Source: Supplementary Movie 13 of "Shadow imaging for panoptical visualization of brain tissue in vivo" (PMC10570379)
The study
The authors label the fluid outside cells in living mouse brain tissue with a dye, so that unlabelled cells appear as dark shadows, and test this with several ordinary light microscopes, including alongside fluorescent sensors.

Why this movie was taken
It is the functional channel of a light-sheet experiment; the dye (Alexa Fluor 568) shadow images are in a separate movie. The sample is a mouse organotypic hippocampal slice, injected in CA1 with AAV5 gfaABC1D-cyto-GCaMP6f and imaged about two weeks later. GCaMP6f is a cytosolic calcium sensor in astrocytes, brighter when calcium rises. One panel, a single plane, apparently in the oblique light-sheet orientation, filmed at 100 Hz on a lattice light-sheet microscope (488 nm excitation). The clock runs from 0.00 to 27.05 s. Colours (black, blue, green, yellow) appear to code intensity from low to high; no key is given. No stimulus is mentioned. The scale bar is unlabelled; it is 5 µm in the matching figure, so probably the same here.

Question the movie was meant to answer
Does the GCaMP6f signal change over time in this field, and if so where and for how long?

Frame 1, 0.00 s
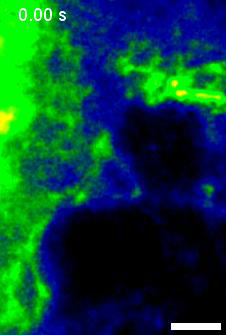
The field is a patch of CA1 neuropil in which astrocytes, and only cells that took up the virus, carry cytosolic GCaMP6f. In other work, astrocytes wrap neuronal cell bodies and synapses with sheet-like processes. They raise calcium by IP3-driven release from the endoplasmic reticulum, mainly in the soma and thick branches, and by entry through the plasma membrane, often in small compartments of fine processes. Such events last from fractions of a second to many seconds. No stimulus is mentioned, so the recording probably asks whether spontaneous events arise here, and whether they stay local or spread.

At the start, sensor signal is strongest in a broad mass cut off by the field edge, probably an astrocyte soma or thick stem, and in a branched process along the upper unlabelled profile, with small hot spots inside it. Between them lies a dim, spongy mesh, probably fine processes too thin to resolve singly. Thin labelled strands follow the rim of the larger rounded, signal-free profile; at roughly 10 µm across, it and its neighbour are probably neuronal somata.

One frame cannot separate high calcium from more sensor or thicker cytoplasm, so these bright sites are a baseline, not yet evidence of activity.

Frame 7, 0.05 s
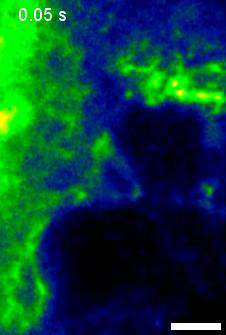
The astrocytes show no local calcium event over these 50 ms, but the whole field dims slightly and together. The broad mass, the branched process beside the upper unlabelled profile, the mesh and the small spots between the two presumed somata all keep their places and mostly lose a few percent of their signal. In any one small area this is no larger than frame-to-frame noise at 100 Hz, but its near-uniform direction across the field makes it a real shift.

A drop this fast and this widespread is unlikely to be calcium, because GCaMP6f takes longer than 50 ms to dim and separate compartments would have to fall at once. Early bleaching or settling of the illumination explains it better, so later dimming needs a local pattern before it counts as falling calcium. The hot spots in the branched process persist in position, so they are real structure rather than noise: thicker cytoplasm, more sensor or steadily raised calcium.

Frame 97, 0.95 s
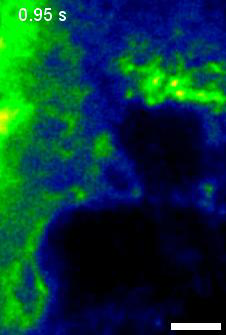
One part of the branched process above the upper presumed soma starts a local calcium rise. The swelling next to the two persistent hot spots turns upward from about 0.3 s, and the lobe facing the soma follows from about 0.5 s. By 0.95 s both are clearly brighter and the swelling nearly matches the hot spots, so the active region is already 2 to 3 µm across. The rise is modest, but it persists in one place while the rest of the field fades, which argues against single-frame noise. The strand leading away from the hot spots is slightly dimmer, so the process is not brightening as a whole, as a focus shift might cause.

A rise over a few hundred milliseconds in so small a region would fit a microdomain event, probably brief release from nearby endoplasmic reticulum or entry through the plasma membrane; the sensor cannot separate these. The broad mass, the spongy mesh and the strands around the larger soma show no rise, and the mesh and strands dim.

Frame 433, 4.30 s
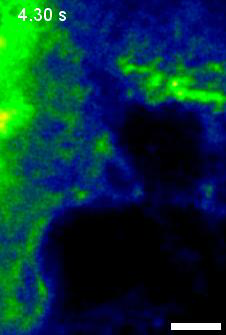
The astrocyte carries a small calcium event outward along the branched process above the upper presumed soma, then begins to clear it. The swelling and the lobe facing the soma are brightest around 1.4 to 1.5 s, and a small detached spot beside them joins slightly later. The outer twig and its far end brighten weakly at about 1.4 s, some 0.6 s after the swelling, and the far end stays raised until about 2.9 s. The swelling's bright phase lasts about two seconds. The paired hot spots and thick strand dim much less, which argues against bleaching or a focus change as the main cause. GCaMP6f releases calcium within a few hundred milliseconds, so the slower fall probably reflects clearance by pumps.

A second, unconnected site flashes. At about 2.25 s a faint thin strand, 2 to 2.5 µm long, lights up along the upper edge of the larger soma within about 0.1 s and fades over roughly a second. The upper part of the broad mass brightens very slowly from about 1.5 s, without a transient.

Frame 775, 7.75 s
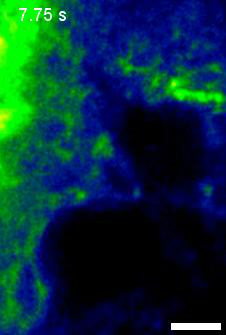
The astrocyte shows no new transient over these 3.5 s; instead, the compartment that was active in the branched process keeps quieting. The swelling nearly holds until about 5.5 s and then fades faster, together with the lobe facing the upper presumed soma and the small detached spot, until the lobe is hardly above the surrounding mesh. The decline therefore continues for several seconds beyond the bright phase.

This is far slower than GCaMP6f's own decay, so cytosolic calcium is probably still falling as pumps and exchangers clear it. The outer twig and the paired hot spots dim too, as do the strands beside the larger soma, which lose about a sixth of their signal. Some bleaching or focus drift may contribute, but uniform bleaching fits poorly, because the thick strand loses little and the upper part of the broad mass slowly brightens and widens. That slow gain could be a gentle calcium rise or a small change of focus; it has no sharp onset and no visible link to the process.

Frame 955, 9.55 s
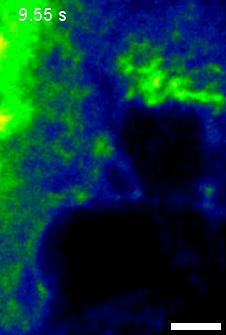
The astrocyte fires a second, stronger calcium event from the same part of the branched process. The swelling takes a small step up at about 7.9 to 8.0 s, pauses, then rises steeply with the lobe facing the upper presumed soma between 8.65 and 9.25 s. The detached spot and outer twig follow within about half a second, and the twig's far end, nearly 4 µm from the swelling, starts at about 9.1 s. By 9.55 s the swelling has levelled off while the twig and its end are still brightening. The active region is now at least 5 µm across.

The same order appeared in the first event, which suggests a favoured source in the swelling, probably clustered IP3 receptors or a local entry pathway. In astrocytes of organotypic slices, most events that outgrow one bulbous node start at a node and pass to its neighbours (PMC7170846). The paired hot spots also gain a little but the thick strand beyond them barely changes, so a focus shift is unlikely and the spread is mainly outward. The upper part of the broad mass is at its brightest near 9.3 s, but has no matching steep step.

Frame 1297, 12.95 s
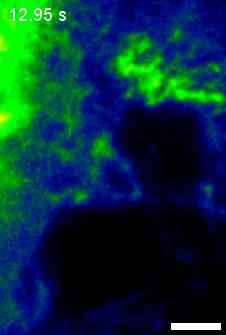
The second calcium event moves outward along the branched process while its starting region levels off. The outer twig and the loop beyond it keep brightening, and a hot spot forms at the twig's far end by about 10.7 s. That end passes half its rise about a second after the swelling does, nearly 4 µm away, and is brightest around 11.5 s. A small spot past the loop rises in step with the loop, so it probably belongs to the same response. The lobe and then the detached spot begin to fade from about 11 to 12.4 s; the swelling and twig have lost only a little by 12.95 s.

Simple decay from one source would normally weaken with distance, so the strong far end hints at further release or entry along the twig, though thicker cytoplasm there could exaggerate it. The patch at the mesh edge beside the upper soma, and thin strands around the small dark profile wedged between the somata, also brighten between about 10 and 13 s. They could be a later, weaker continuation, a separate rise or a focus change. The thick strand and broad mass show no rise, while the strands beside the larger soma lose nearly a third of their signal.

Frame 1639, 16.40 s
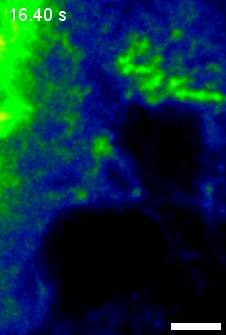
The astrocyte is slowly recovering from its second calcium event, with no further spread along the branched process. The swelling, the outer twig and its far end dim in parallel and keep about two thirds of their rise, whereas the lobe facing the upper presumed soma and the small detached spot have lost about half of theirs by 16.40 s. Fast clearance is thus local to the thin side structures, perhaps because they have more membrane pumps for their volume. Recovery is incomplete some eight seconds after onset. The spot past the loop fades only slightly, like the loop, which supports its link to this event.

The faint thin strand at the upper edge of the larger soma flashes again at about 15.85 s, in the same place as before and with the same fast rise and fade over about a second. A repeat there makes noise unlikely. A field-wide blackout near 15.40 s is an imaging fault. The small bright point at the junction between the somata is strongest near 13.6 s and then fades, while the patch beside the upper soma keeps its gain. The broad mass shows no transient.

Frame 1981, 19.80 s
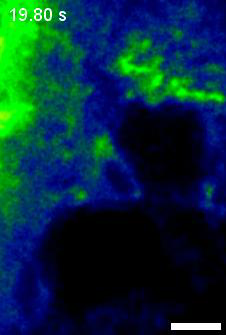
The astrocyte's branched process keeps settling after the second calcium event, with no third event of comparable size. The outer twig and the loop beyond it lose a little more signal, while the swelling and the lobe facing the upper presumed soma change little and stay above the mesh. Calcium removal has therefore slowed or is nearly balanced by leak and entry, and the site has not clearly returned to baseline. The small spot past the loop fades along with the loop.

Beside the lower, outer corner of the upper soma, a thin labelled process brightens gradually, most clearly by 19.25 to 19.80 s. This could be a separate local calcium rise, but a small focus shift could do the same. The upper part of the broad mass begins to dim gradually, without a transient. The strands beside the larger soma lose roughly another quarter of their signal, whereas the patch at the mesh edge beside the upper soma holds. Bleaching common to all structures therefore cannot explain the whole pattern; falling calcium or a change of focus beside the larger soma must add to it.

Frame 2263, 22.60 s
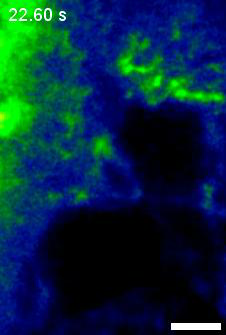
The astrocyte's outer twig makes a brief calcium rise while the rest of the branched process goes on recovering. The twig brightens within about 0.15 s at 20.1 s and is back near its earlier level in about a second, with little change in the swelling, so this small event starts outside the usual source. A curved strand in the mesh steps up at nearly the same moment. The swelling and lobe keep dimming, and the detached spot has nearly sunk into the mesh. The thin process beside the lower, outer corner of the upper soma stays raised.

The broad mass dims overall, mainly in its upper part and between its two brightest parts, apart from a local brightening at its upper margin at about 21.3 s that lasts roughly a second. From about 21.9 s a thin rim on the far side of the larger soma, away from the mass, begins to light up at its lower end. It has extended about 3 µm toward the upper soma by 22.60 s. This looks like calcium moving along a fine process, but a process tilting into the imaged plane could do the same.

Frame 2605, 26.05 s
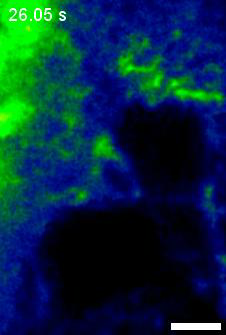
A calcium signal appears to travel along a thin process on the far side of the larger soma, and the broad mass then starts a rise of its own. The lit rim lengthens toward the upper soma until about 24.1 s, covering some 8 to 9 µm in about 2.2 s, or nearly 4 µm per second. It stays lit, with one bright spot at the field edge and a fainter one nearer the soma, both established by about 24 s. Such ordered brightening would fit a wave of regenerative release in a perisomatic process. A process tilting into the imaged plane remains possible, since the signal persists.

The upper part of the mass is dimmest near 24.5 s, recovers modestly, then brightens steeply from about 25.2 s, when its bright region widens and gains a small new peak. This reversal rules out bleaching as the cause. If the mass is a soma or thick stem, release from the endoplasmic reticulum is a plausible source, though its lower part shows no clear gain. The swelling, its lobe and the outer twig dim further. Nothing visibly travels between the rim, the mass and the branched process, so a link is unsupported.

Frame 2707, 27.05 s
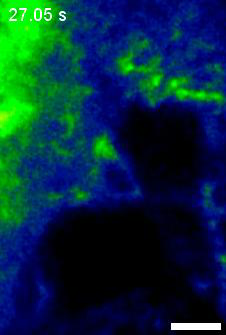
The astrocyte's calcium rise spreads through the broad mass to the end of the recording. From its upper part it fills the zone between the two bright parts at about 26.2 to 26.4 s, the lower part gains modestly, and the labelled area further down toward the larger soma follows at about 26.6 to 26.8 s. This order favours a travelling rise over a focus change, and landmarks around both somata stay in place. Release from the endoplasmic reticulum in a soma or thick stem would fit, but the source may lie outside the field, and the peak is not recorded.

A second site joins: the lower corner of the patch beside the upper soma brightens sharply at about 26.05 to 26.1 s, over about 2 µm, and has partly faded by 27.05 s. No lit path connects it with the mass. The rim on the far side of the larger soma stays lit. The branched process shows no third event from its swelling. Across the movie, its two local events last several seconds or more, and no wave visibly links them to this late rise.

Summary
Astrocytes control cytosolic calcium locally: release from the endoplasmic reticulum or entry through the plasma membrane raises it, and pumps and exchangers lower it. GCaMP6f reports the balance in each compartment, although brightness also depends on cytoplasm thickness and sensor amount. Here, a branched process runs beside an unlabelled profile, probably a neuronal soma. One swelling on it brightens from about 0.3 s, peaks near 1.5 s and fades until about 7.7 s; the outer twig follows weakly, about 0.6 s later. The same site rises again from about 7.9 s, steeply between 8.65 and 9.25 s, and this event reaches the twig's far end about a second later. Swelling and twig then dim in parallel to the end. The upper part of the broad mass, probably an astrocyte soma or thick stem, brightens slowly to about 9.3 s, dims until about 24.5 s, then rises again. A thin rim beyond the larger soma lights up in sequence from 21.9 to 24.1 s. No wave visibly links these sites.

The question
Yes, the GCaMP6f signal changes, most strongly in the branched process beside the upper presumed soma. The first event is bright for about two seconds and declines for several more. The second starts near 8 s, covers at least 5 µm and outlasts 10 s. Briefer changes occur in the twig at 20.1 s, in a faint strand at the larger soma's edge at 2.25 and 15.85 s, and in the patch beside the upper soma at 26.1 s. The late rise in the mass, steep from about 25.2 s, is unfinished. The movie answers where clearly, but duration only partly, because baseline is uncertain and the early field-wide dimming points to bleaching.

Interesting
1. Both events start in the swelling and reach the twig 0.6 to 1 s later, but the second is much larger there. In organotypic slices, events that outgrow one bulbous node mostly start at a node, and wider shafts pass them on better (PMC7170846). I am fairly sure of the order, not of the mechanism. Longer recordings in IP3R2-deficient astrocytes, or with calcium entry blocked, could test it.

2. The rim beyond the larger soma lights up at nearly 4 µm per second, about the pace at which the second event crosses the twig. A calcium wave in a fine perisomatic process would fit, but it never dims again, so a process tilting into focus is possible. I am moderately sure of the order. Volume imaging with a calcium-insensitive fluorophore could decide.

3. The strands on the near side of the larger soma lose most of their signal by about 20 s, while the patch beside the upper soma dips and recovers. Calcium may have been falling from an earlier rise, but focus drift or uneven bleaching is equally plausible. My confidence in a calcium cause is low. The same volume imaging, with the shadow channel, could test it.

